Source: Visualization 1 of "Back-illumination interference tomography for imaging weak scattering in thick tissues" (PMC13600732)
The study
The authors introduce BIT, a label-free microscope that images thick tissue from one side. An LED is imaged beyond the focal plane of a high-NA objective, and light scattered back from there passes through the focal plane, giving contrast to weakly scattering objects.

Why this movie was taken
It tests BIT on blood in a living person. The underside (ventral surface) of a human participant's tongue was held steady with a suction cap on a 40x, 1.15 NA water-immersion objective. There is no dye or label. Green 530 nm light was used so that grey levels carry both absorption (haemoglobin) and phase signals. Single grey panel showing a capillary loop that runs towards and then away from the tissue surface, perpendicular to the image plane. Acquired at 200 frames per second (5 ms apart, 1 ms exposure); 75 frames, about 0.4 s if none were dropped. No clock; the length of the white scale bar is not given.

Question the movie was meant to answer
What can be seen of blood cells in a capillary of living human tissue with this method, and how do they look over time?

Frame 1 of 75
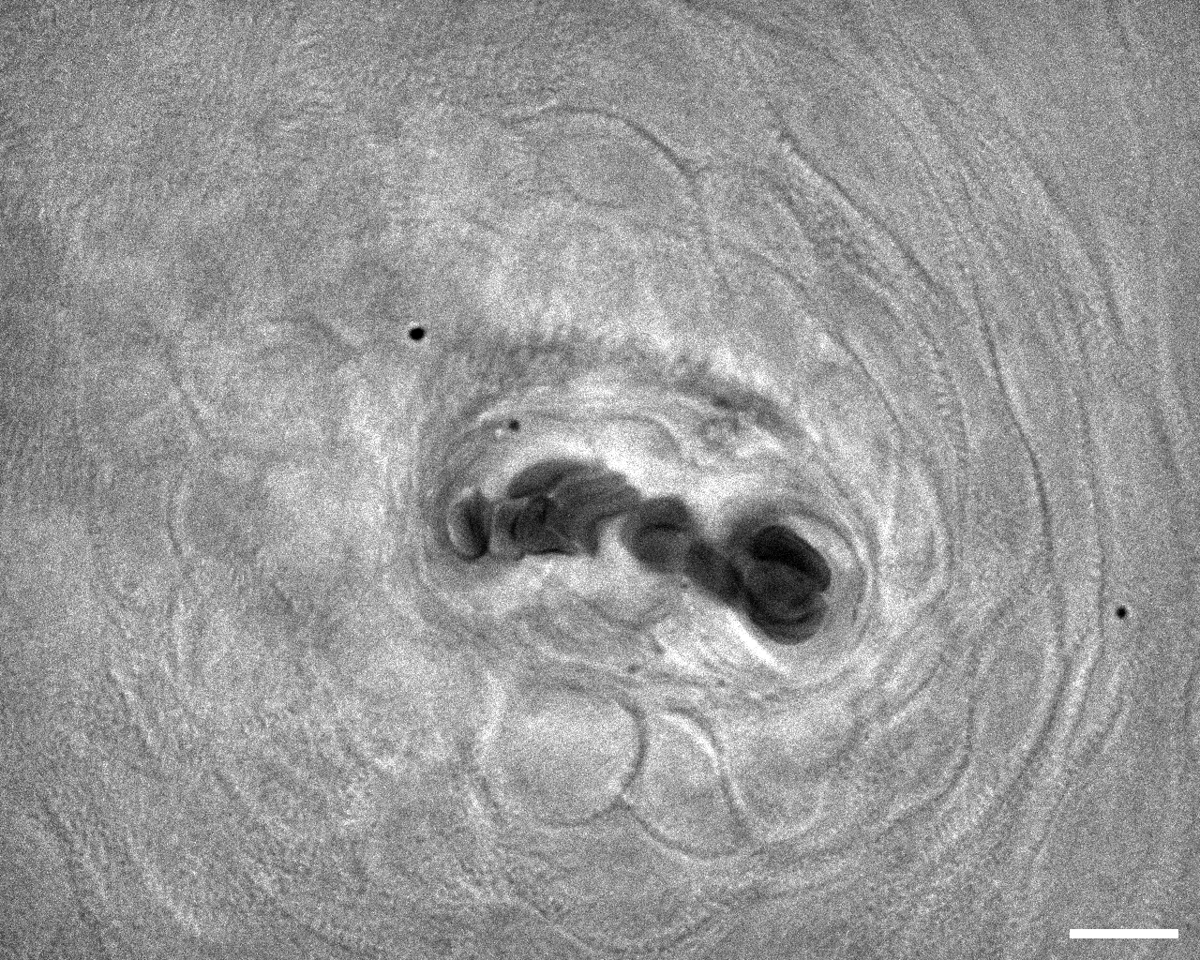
This is a capillary loop, a hairpin of endothelium that carries blood up towards the epithelium of the tongue's underside and back down again, so that oxygen and nutrients can diffuse into an epithelium with no vessels of its own. Around it, curved cell borders and nested contours, including large rounded outlines beside the loop, probably belong to the squamous epithelium and the connective-tissue papilla that holds the vessel.

Red cells make the loop visible: haemoglobin absorbs green light strongly, so they are dark without dye, while plasma and the thin endothelium absorb little. Human red cells lack a nucleus and have a flexible membrane skeleton, which lets them fold and squeeze through a tube about as narrow as themselves. At 5 ms per frame, the movie can test whether individual cells can be followed as they deform and pass.

Now the loop is well filled. Red cells overlap like tilted coins along the crest, with curved edges still separating individuals, and one cell at the narrow end looks curved or seen nearly edge-on. The opposite end is rounder and darkest, probably because that limb runs along the viewing axis and several cells overlap in depth. A single frame cannot show flow direction, and I see no clear white cell.

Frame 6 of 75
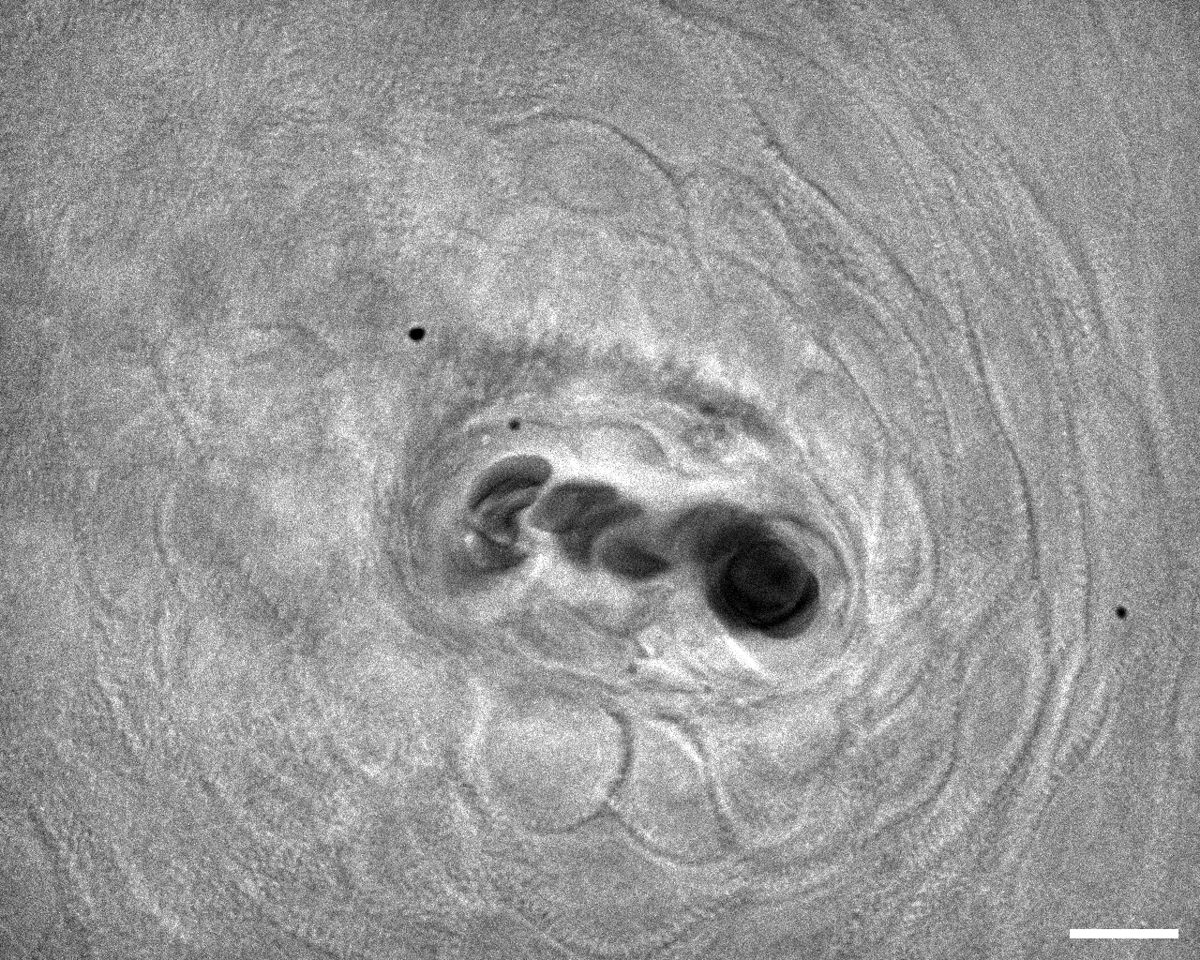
The red cells flow from the round, dark limb across the crest and turn down at the narrow end, so the dark limb is the inflow side, which frame 1 could not show. One staggered pair crosses most of the crest in about 20 ms, covering roughly half a cell length per frame. That is probably just under 1 mm/s if these cells are about 8 µm across. The surrounding tissue drifts only slightly.

The packed row has opened into separate cells with clear plasma gaps, so cell supply varies within milliseconds. Many cells are bent into crescents or hooks, as expected when plasma shear and the turning wall fold a soft, nucleus-free cell. Their staggered pairing suggests the lumen is somewhat wider than one folded cell, so flow is not strictly single-file.

At the outflow end, a leading cell blurs and fades, probably descending out of focus, and the pair now overlaps there. The inflow limb stays dark, with cells still stacked in depth.

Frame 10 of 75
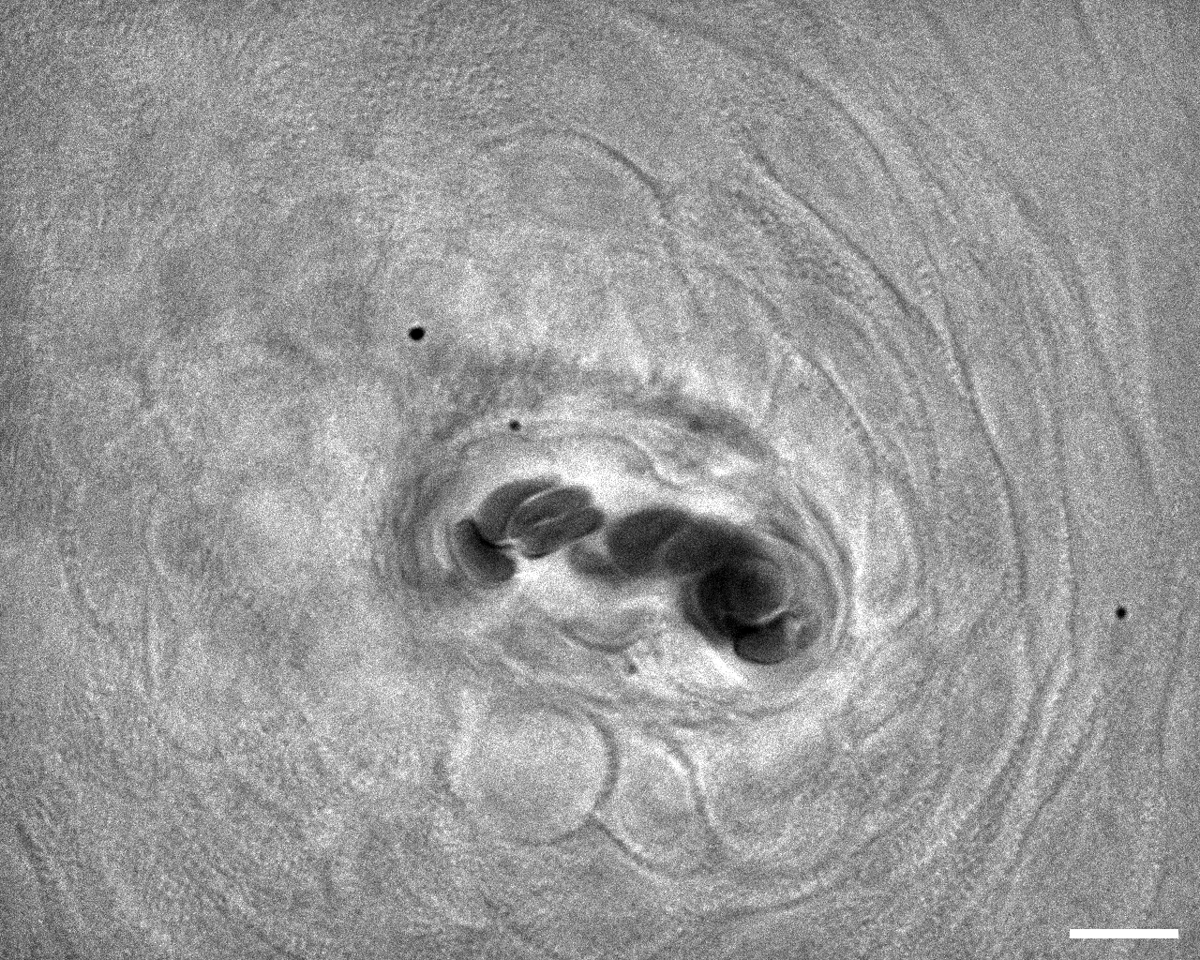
The loop keeps passing red cells at an almost steady pace. The staggered pair already at the outflow bend fades from view within about 10 ms, and the overlapping group behind it follows: its leading cell narrows and drops out of focus, while its trailing cell remains as a small, dark crescent. A third group leaves the inflow limb, takes over the crest and nears the bend, again moving about half a cell length per frame. The tissue drifts far less, so this is real flow.

This third group shows fine parallel lines that stay together as it moves. Probably these are two or three discs stacked face to face and seen nearly edge-on, though one folded cell could look similar. Such stacking may simply reflect crowding; the movie cannot show whether plasma proteins such as fibrinogen help hold the cells together.

The inflow limb, a dense disc until now, opens at its outer edge to show a separate curved cell. This supports the earlier idea that its darkness comes from several cells overlapping in depth. Fresh cells follow close behind onto the crest.

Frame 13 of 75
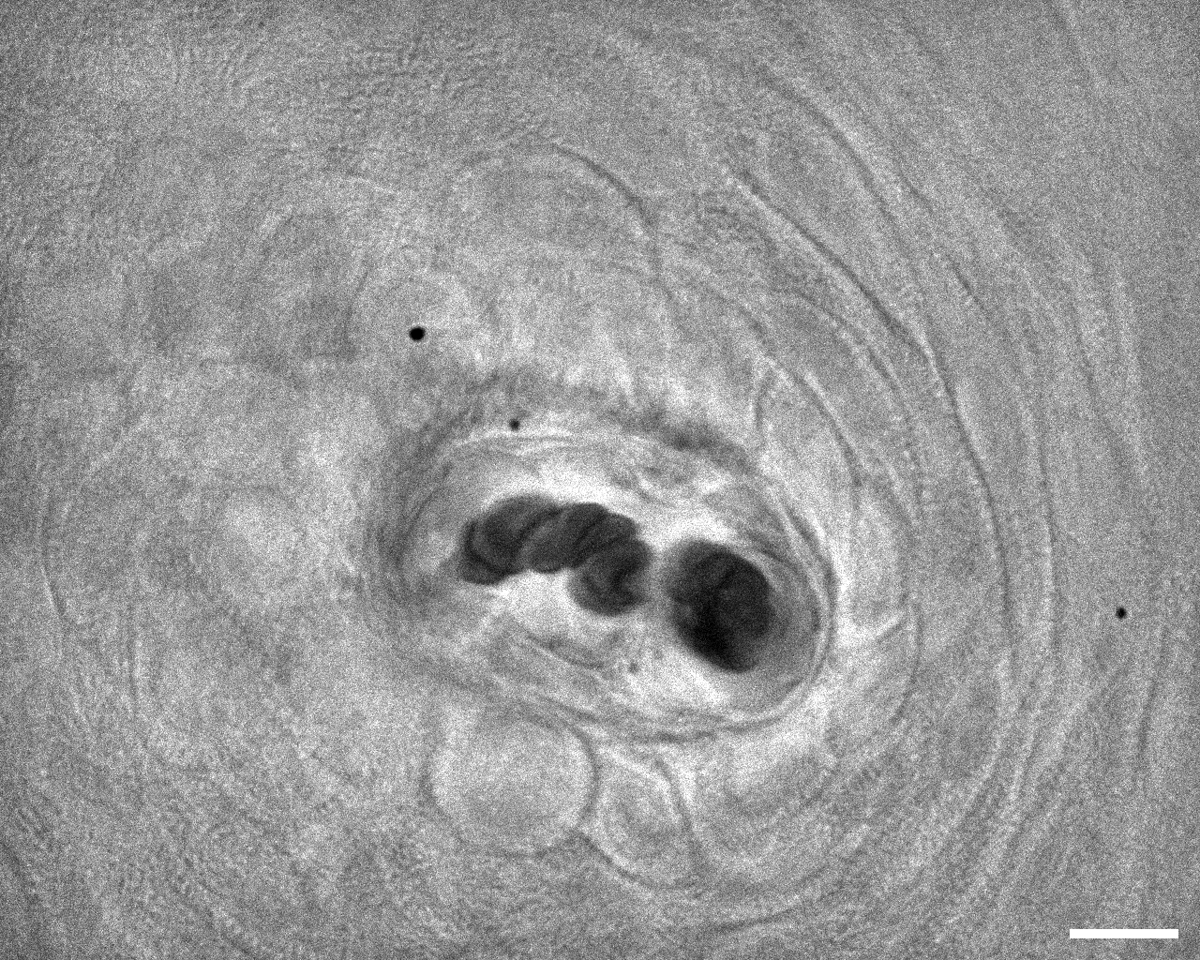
The loop finishes passing one group of red cells and carries the next train across the crest, still at about half a cell length per frame. The stacked group keeps its parallel seams as it presses into the outflow bend, then fades to a ghost and is gone 15 ms after the last note, as it descends out of focus. Its seams lasting into the turn favour several stacked discs over one folded cell.

Behind it, overlapping tilted cells travel as a compact train, and a plasma gap opens between its last cell and the inflow limb. Red cell supply thus pulses while flow stays nearly steady, probably because cells arrive unevenly from upstream. That last cell has a notch in its upstream side, perhaps the hollow rear of a cup shape produced by shear, though a tilted disc could look alike.

In the inflow limb, a rounded cell with an inner ring briefly appears, probably a disc rising nearly face-on; oblique edges then replace it as fresh cells approach the crest. The surrounding epithelium shifts slightly, far less than the blood.

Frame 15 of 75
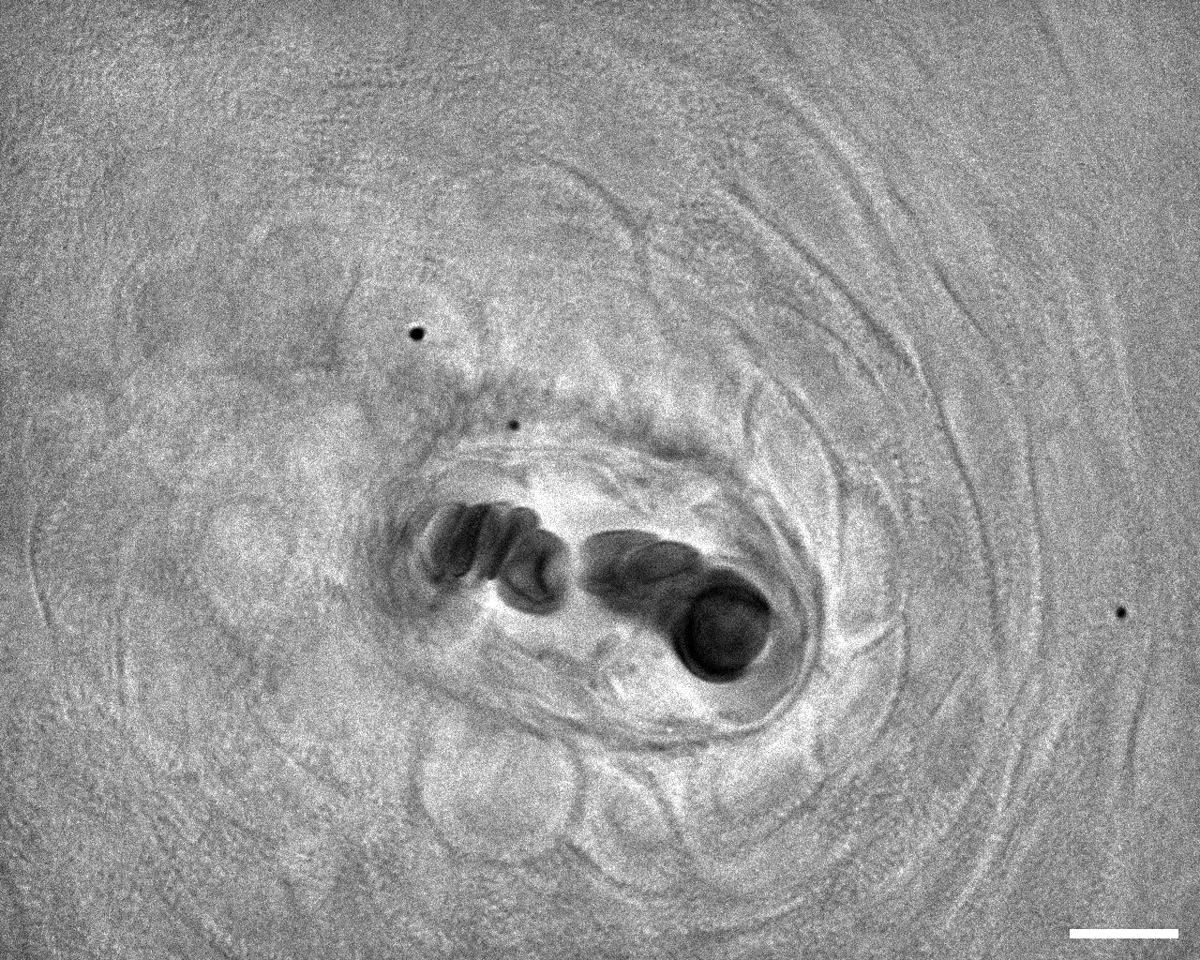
The loop carries a whole train of red cells into its outflow bend, and the plasma gap behind them travels at the same pace, about half a cell length per frame. The gap is therefore a parcel of plasma moving with the blood, as expected if uneven supply comes from upstream. The epithelium drifts the same way by roughly a fifth as much, so true flow is slightly slower than the cells appear.

At the bend the leading cells bunch into narrow parallel plates while the last keeps advancing. Probably they tip edge-on as they turn downwards, though crowding may add to this. The last cell's notch gives way to a rounder outline, then a curved inner fold, so it rotates or deforms within 10 ms; a fixed cup shape is only one reading.

Fresh cells spill from the inflow limb onto the crest. Below them, a round cell shows a dark rim and paler centre, probably a biconcave disc nearly face-on, with its thicker rim absorbing more, although cells stacked beneath could contribute.

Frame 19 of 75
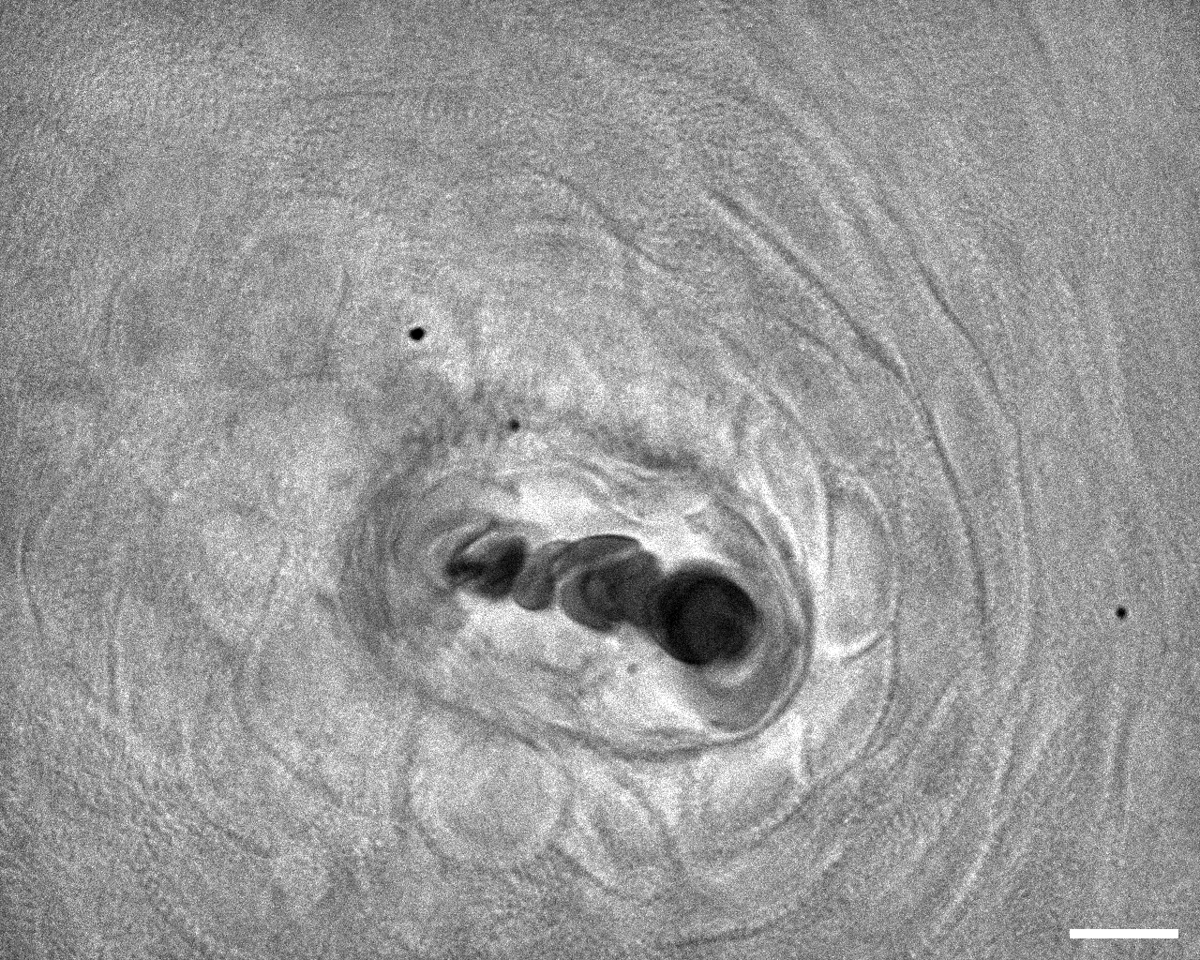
The loop clears the plasma gap into the outflow limb and refills the crest within 20 ms. The gap moves about two-fifths of a cell length per frame, slightly slower than before, until the last cell ahead of it reaches the bend, shows its hollow upstream face again, and fades to a ghost. That returning hollow favours a shear-cupped cell, though a tilted disc is still possible.

The next train leads with a broad, pale, thin-edged cell over a darker one. Probably the pale cell offers green light a thinner layer of haemoglobin; at the bend both collapse into a small folded mass. Their slower sideways advance there fits a downward turn, not necessarily slower blood.

In the inflow limb, nested arcs peel onto the crest while the round outline keeps its place and size. I would therefore correct my single-disc reading: the outline probably reflects the lumen filled by successive cells. Surrounding contours also shift, perhaps through a small focus change.

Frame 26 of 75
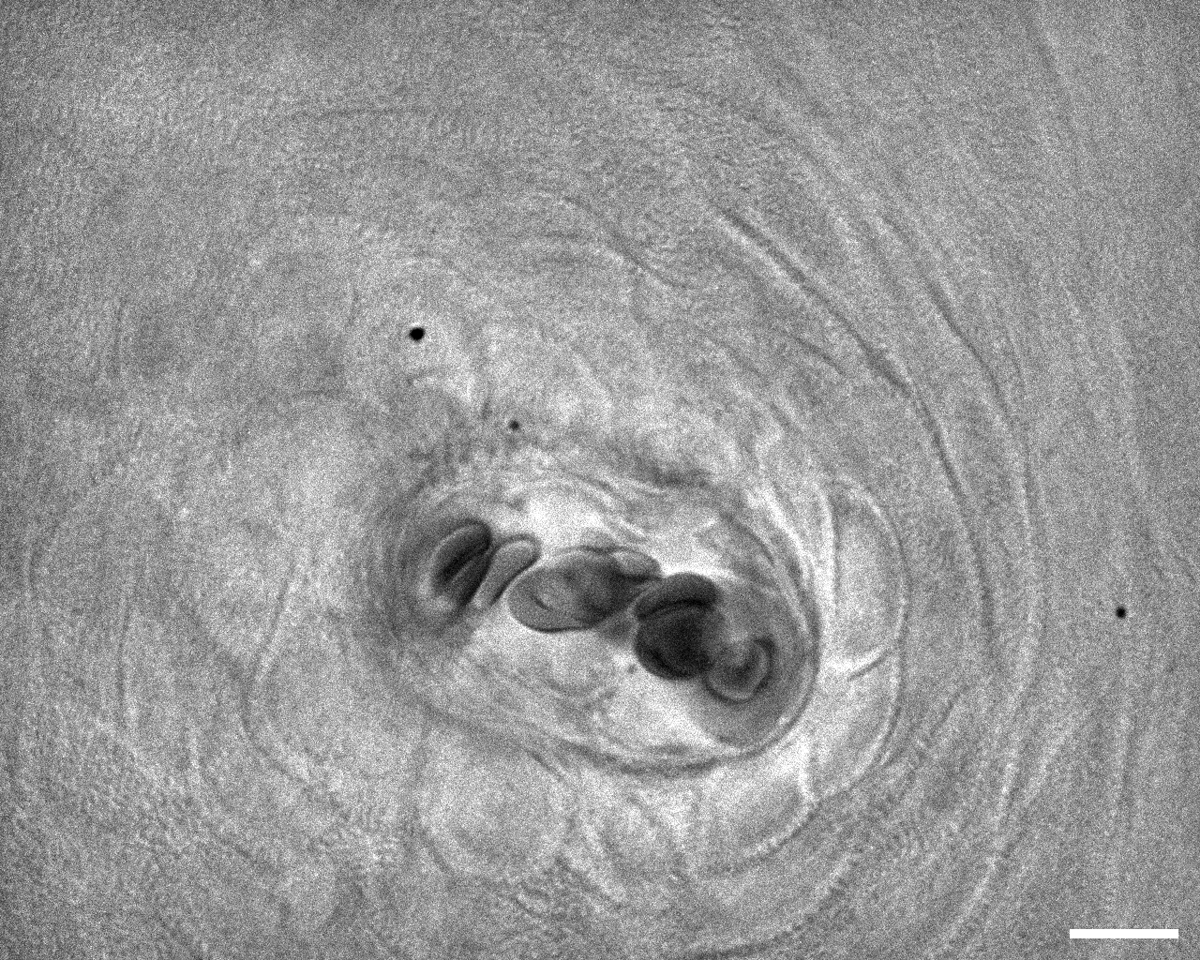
The loop passes red cells at a nearly unchanged pace, about two-fifths of a cell length per frame. The one quick step just after the last note is probably a missing frame and not faster blood, because cells and epithelium both jumped about twice as far as in neighbouring steps. Otherwise the epithelium drifts only mildly. Driving pressure and resistance therefore show no clear change over this stretch.

The train stays nearly continuous. A broad group with irregular curved folds reaches the outflow bend and resolves into parallel plates, strengthening the idea that stacked cells tip edge-on as they turn. Behind it, a slender pale cell keeps a narrow, bent outline, while the following group stays broad, so neighbours take different shapes or orientations in the same flow.

In the inflow limb, a dark round mass moves off towards the crest, exposing a small hook-shaped cell behind it. That corrects my lumen reading: the round outline belongs at least partly to the cells themselves.

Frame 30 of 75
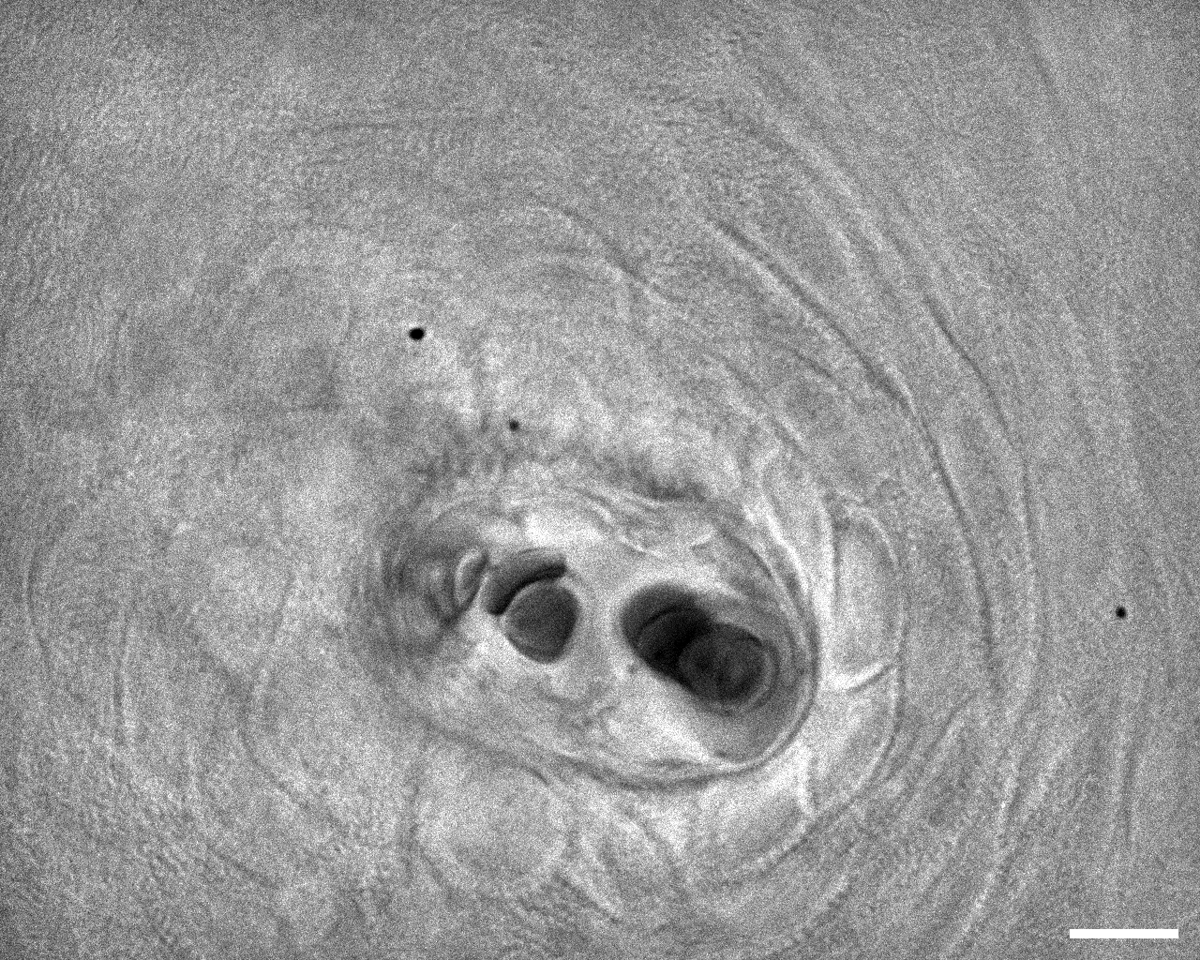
The loop is now bringing up a column of red cells and spreading it along the crest. In the inflow limb, the hook-shaped cell gives way to one very dark, round profile. This barely moves sideways at first, then fans into overlapping discs with faint inner rings. That is strong support for several cells stacked along the viewing axis, their absorption adding until the bend staggers them.

The plasma gap ahead of this column probably widens partly through geometry: cells on the crest move sideways while those behind are still climbing. Uneven supply could add to it.

Cells on the crest keep their pace, about two-fifths of a cell length per frame, so the gap does not come with any clear change in flow. A bent, edge-on cell and its rounder partner cross together, the rounder one becoming slightly angular. Ahead of them, a folded cell trails a thin strand back towards the pair, probably stretched membrane or an edge-on rim, before its group fades into the outflow limb.

